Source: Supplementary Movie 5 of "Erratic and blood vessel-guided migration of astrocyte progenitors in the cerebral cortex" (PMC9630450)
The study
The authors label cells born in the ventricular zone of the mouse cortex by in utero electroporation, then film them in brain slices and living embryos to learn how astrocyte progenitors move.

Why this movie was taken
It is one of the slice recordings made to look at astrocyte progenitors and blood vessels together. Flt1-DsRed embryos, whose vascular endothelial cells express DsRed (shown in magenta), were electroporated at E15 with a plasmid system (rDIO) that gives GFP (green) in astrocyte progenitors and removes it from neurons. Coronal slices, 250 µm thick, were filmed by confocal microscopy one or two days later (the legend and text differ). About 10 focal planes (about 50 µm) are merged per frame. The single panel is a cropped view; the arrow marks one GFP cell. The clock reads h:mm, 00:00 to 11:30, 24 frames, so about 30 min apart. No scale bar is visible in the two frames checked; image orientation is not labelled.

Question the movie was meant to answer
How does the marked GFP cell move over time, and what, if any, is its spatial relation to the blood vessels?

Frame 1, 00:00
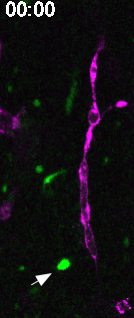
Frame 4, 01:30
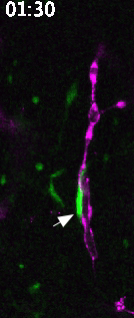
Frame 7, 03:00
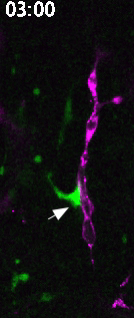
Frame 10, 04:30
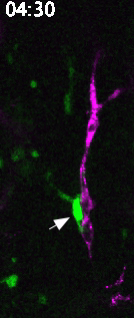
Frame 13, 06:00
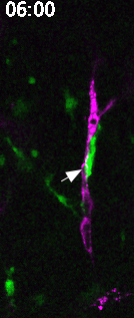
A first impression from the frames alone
The tissue appears to stretch along the vessel axis while the vessel does not stretch with it. Seen: both specks keep their shape and move smoothly in the marked cell's net direction. By eye the speck nearer the branch level moves almost twice as far as the other, so their spacing grows by roughly 40-50% over the movie. The ringed endothelial body at the branch point stays almost in place, and both labelled vessel ends draw inward. Inference: if the specks are passive markers, the parenchyma is spreading along this axis and slipping past the vessel. Endothelial retraction could then be partly mechanical, and the marked cell's net advance would be smaller relative to local tissue than relative to the frame. Uniform drift or frame registration cannot change the spacing. Specks at different depths or slowly moving specks could. The notes used the specks only as a drift reference.

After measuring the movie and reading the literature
Specks spread beside a vessel; cause unsettled
Two small green dots beside a mouse brain blood vessel move apart by almost half while the vessel shortens, but other dots nearby close up, so the movie cannot tell whether the tissue is stretching, shearing or carrying dots that move by themselves.

What cannot be tested comes first. The movie merges about 50 µm of depth, the specks are of unknown identity, and no dense tissue marker is present. Whether the tissue stretches, shears between layers, or carries specks that move by themselves is therefore open.

What is seen is firm for the named pair. The upper speck travels 65 px toward the pia and the lower 34 px, so their spacing grows from 66 to 97 px, or 47%, against jitter of about 1 px. The kymograph shows two clean lines. Most of the growth comes after six hours. The ringed endothelial body meanwhile shifts about 6 px the other way, and the labelled vessel shortens from about 212 to 149 px by 7.5 h, though dimming at its lower end may add to this. Specks and vessel move differently.

Other specks give a split verdict. Among five tracked to frame 22, spacing grows in 7 of 10 pairs and shrinks in 3 (arithmetic on). Leave out the faint speck on the right and it is 3 of 6 each way. A left-edge speck closes on the lower speck from 20 to 3 px, and the upper speck closes on another neighbour from 14 to 5 px. I first called these overtakings; the tracks do not secure that, because one speck is lost at the edge and the other crossing is 2 px in the last frame. A uniform axial stretch still fails, with residuals up to 20 px, or 10 px if lateral position is included.

Evidence for stretch must be stated too. Six specks fit a straight gradient over the first 5.5 h (r 0.97), steps are partly shared (r 0.25-0.76), and the two lowest specks move least. But the left-edge speck, not in that fit, moves about twice the predicted amount. The disagreeing specks lie to one side, which suits shear as well as independent motion. In Movie 6, similar specks lie among beaded radial lines, which makes radial-process fragments plausible; no joining fibre was found here.

Of four other slice movies, one has a moderate same-sign gradient (Movie 1, r 0.64), one a weak one (Movie 6), one is reversed or flat (Movie 16) and one has too few tracks (Movie 4). Slip against a vessel was not measured in any.

The marked cell advances roughly 240 px against 12-65 px for the five specks, so its migration is not explained by drift, though its speed may be overstated by up to about a quarter.

Fig. 3d prints the specks without comment, and I found no tissue-motion correction in Methods. Slice swelling and drift are known (PMC6305551). The raw z-stacks would decide.

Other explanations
1. Depth-dependent or lateral shear with passive specks (about 35%). For: shared steps; the specks that disagree, D and E, lie 25-35 px to one side of A and B; the D-E pair on that side stays nearly constant (-3%) while A-B opens (+35%) by frame 22. Against: depth unknown, so untested.
2. Coherent axial stretch of tissue past the vessel, as proposed (about 15%). For: 7 of 10 pairs spread, the two lowest specks (C, F) move least, early linear gradient 0.126 per px (r 0.97, six specks), same sign in Movie 1. Against: 3 of 10 pairs close; E moves -27 px by frame 13 where the line gives about -14; 1D fit residuals up to 20 px; reversed sign in Movie 16 control.
3. Stage drift, frame shifting or tracking error (about 5%). Lateral shift is real (specks about 7 px left, black border at right from frame 21) but a rigid shift cannot change spacing; A and B are clear in the kymograph. E, F and C are less secure.

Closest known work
PMC6305551 (opened by passages) is nearest: rat cortical slices under oxygen-glucose deprivation swell, borders expand, and cells shift about 36-42 µm horizontally and vertically within 30 min. Same: slice tissue moves tens of µm and expands. Differs: acute slices, induced insult, minutes; objects including vessels drift with the tissue. Left as new: specks and a vessel moving differently over hours in an embryonic slice, seen in one movie with cause untested.
PMC4557061 (opened by passages): capillaries survive in cultured brain slices without circulation; no retraction or slip in the passages read.
PMC9630450 (source, opened): same recording; specks not analysed in the passages read.
PMC8343001 (abstract only): mechanics of the embryonic apical surface.

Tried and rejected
My first claim that neighbouring specks exchange rank: narrowed to closing gaps, because E is lost at frame 23 and the A-D crossing is 2 px in one frame. My first statement that no other movie supports stretch: narrowed, because Movie 1 has the same sign. Strict LoG tracker missed A, so its negatives were discarded. Search for a fibre joining A and B: none convincing. Vessel-window phase correlation: noisy, not relied on. Movie 6 track (144,165) switches specks and was dropped. Movie 16 control fit includes static label pixels at y about 22-24; used only for sign.

